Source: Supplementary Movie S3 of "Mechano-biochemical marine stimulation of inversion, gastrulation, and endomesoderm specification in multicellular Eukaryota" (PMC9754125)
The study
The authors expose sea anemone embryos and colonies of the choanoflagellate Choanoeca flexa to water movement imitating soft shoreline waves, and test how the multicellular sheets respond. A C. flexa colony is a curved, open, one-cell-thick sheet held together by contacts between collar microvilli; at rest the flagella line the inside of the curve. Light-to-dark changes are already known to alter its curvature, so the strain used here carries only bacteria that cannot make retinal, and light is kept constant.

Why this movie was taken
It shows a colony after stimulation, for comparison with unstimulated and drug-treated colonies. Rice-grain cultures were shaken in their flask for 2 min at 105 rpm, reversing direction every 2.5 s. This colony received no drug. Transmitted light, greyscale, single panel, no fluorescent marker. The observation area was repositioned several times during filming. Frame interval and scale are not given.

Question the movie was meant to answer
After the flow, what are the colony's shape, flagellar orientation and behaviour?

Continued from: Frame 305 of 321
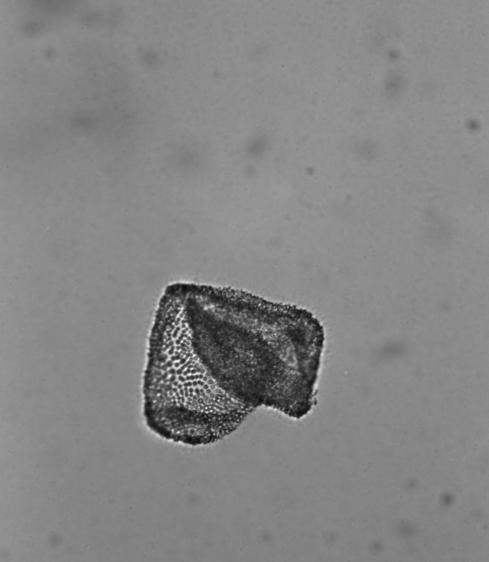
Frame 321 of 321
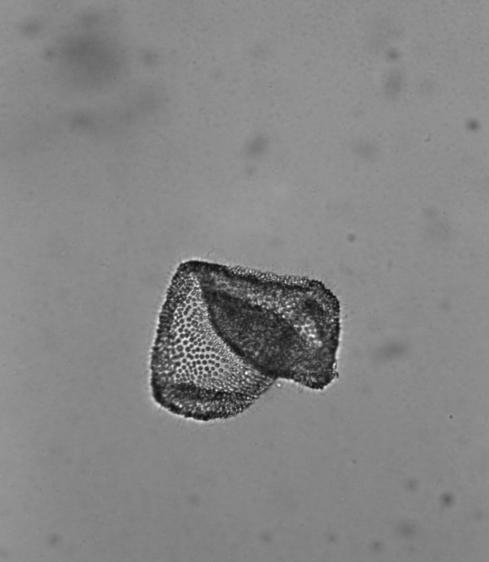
The colony is still swimming as the movie ends, with the edge beside its apex leading. It gains about half its width relative to a small free particle. Only about a tenth comes early; it then quickens, gaining around a fifth across a stage move and nearly another fifth while that particle holds still. The pace is about 4% of a width per frame both during and after the move, so the quickening is the colony's own and flagellar thrust persists.

The apex-to-tuft line keeps its length and turns by no more than about 1°, yet the two edges meeting at the apex spread by roughly 10° and the face-on mosaic broadens. A slight roll toward us is likely, although a small local opening of the sheet is possible. The notch and overlap remain, so linked collars still hold the bend.

A fine fringe persists at the leading edge and rounded corner. With sustained swimming, it favours a flagella-out colony without proving orientation everywhere. I saw no inversion during filming, so any flow-triggered inversion came earlier, and only comparison with unstimulated colonies can establish it.

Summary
*Choanoeca flexa* cells join by their collar microvilli into a single-layered sheet. In other work, actomyosin contraction at the cell apices turns relaxed, feeding sheets, which barely swim, into a flagella-out form that swims well (PMC7616088). No frame interval is given, so times are frame numbers. Neighbouring frames are stored in swapped pairs throughout, so the apparent backward steps are not behaviour; rates here use the restored order.

This colony is already strongly bent at frame 1, with a face-on cell mosaic, a dense overlap and a tuft of cells at one corner. It keeps that folded form to frame 321; changes in the pocket, notch and overlap fit mainly tilt and focus, and no inversion occurs. The colony swims through most of the movie, usually by 2–5% of its width per frame past stationary particles. It arcs by about 55° by frame 41, glides straighter to 63, arcs about 50° the same way by 104, and reverses its turning near frame 113. It speeds up to frame 140, nearly stalls from about 147 to 162, recovers by 176 and slows again before 252. Between 255 and 295 it pivots about 55° while still advancing, then turns back about 20°. Flagellar thrust probably persists while tilt of the lopsided sheet alters torque.

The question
The movie answers this in large part. Shape is clear: after flow the colony is a coherent, strongly bent sheet, best seen at frames 1, 119 and 321. Behaviour is also clear: it swims as one body with variable turning, shown by its travel past stationary particles over frames 64–104, 177–217 and 268–295. Flagellar orientation is supported but not settled: straight hairs point outward from the rounded corner near frames 103–104, 293–295 and 303–304, and a fringe lines the leading edge from 302, favouring flagella-out, but these are local and near the resolution limit. In the companion movies, whose treatments the files do not state, the colonies with clear outward hairs travel, while the main ones without them stay in place, which fits the same reading. Bending began before filming, so this movie cannot show that flow caused it; that needs the unstimulated colonies, and the drug-treated ones to test mechanism.

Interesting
1. The colony's turning reverses repeatedly (near 113, in 122–162 and in 255–295) while its forward motion mostly persists. Sheet geometry, rather than coordinated beating, may steer it. I am fairly sure of the turning, since reversals come with the stage still, but unsure of the cause. Three-dimensional tracking with high-speed flagellar imaging and fluid modelling could test this.

2. The sheet keeps corners and overlapping lobes instead of a smooth cup, and does not visibly relax. Uneven contraction, colony shape or collar connections could lock in the folds. Persistence is clear; the mechanism is a guess. Volumetric imaging of many colonies before and after flow, with myosin inhibition and longer recovery, would separate these.

3. The colony brakes within about eight frames near 147, from its fastest swimming to almost no headway, as one lobe meets or overlaps a large out-of-focus object, and later swims free. A hindrance, opposing flagellar forces or steering out of plane could each do this; the stall is clear, contact is not. Focal stacks around such encounters would tell.

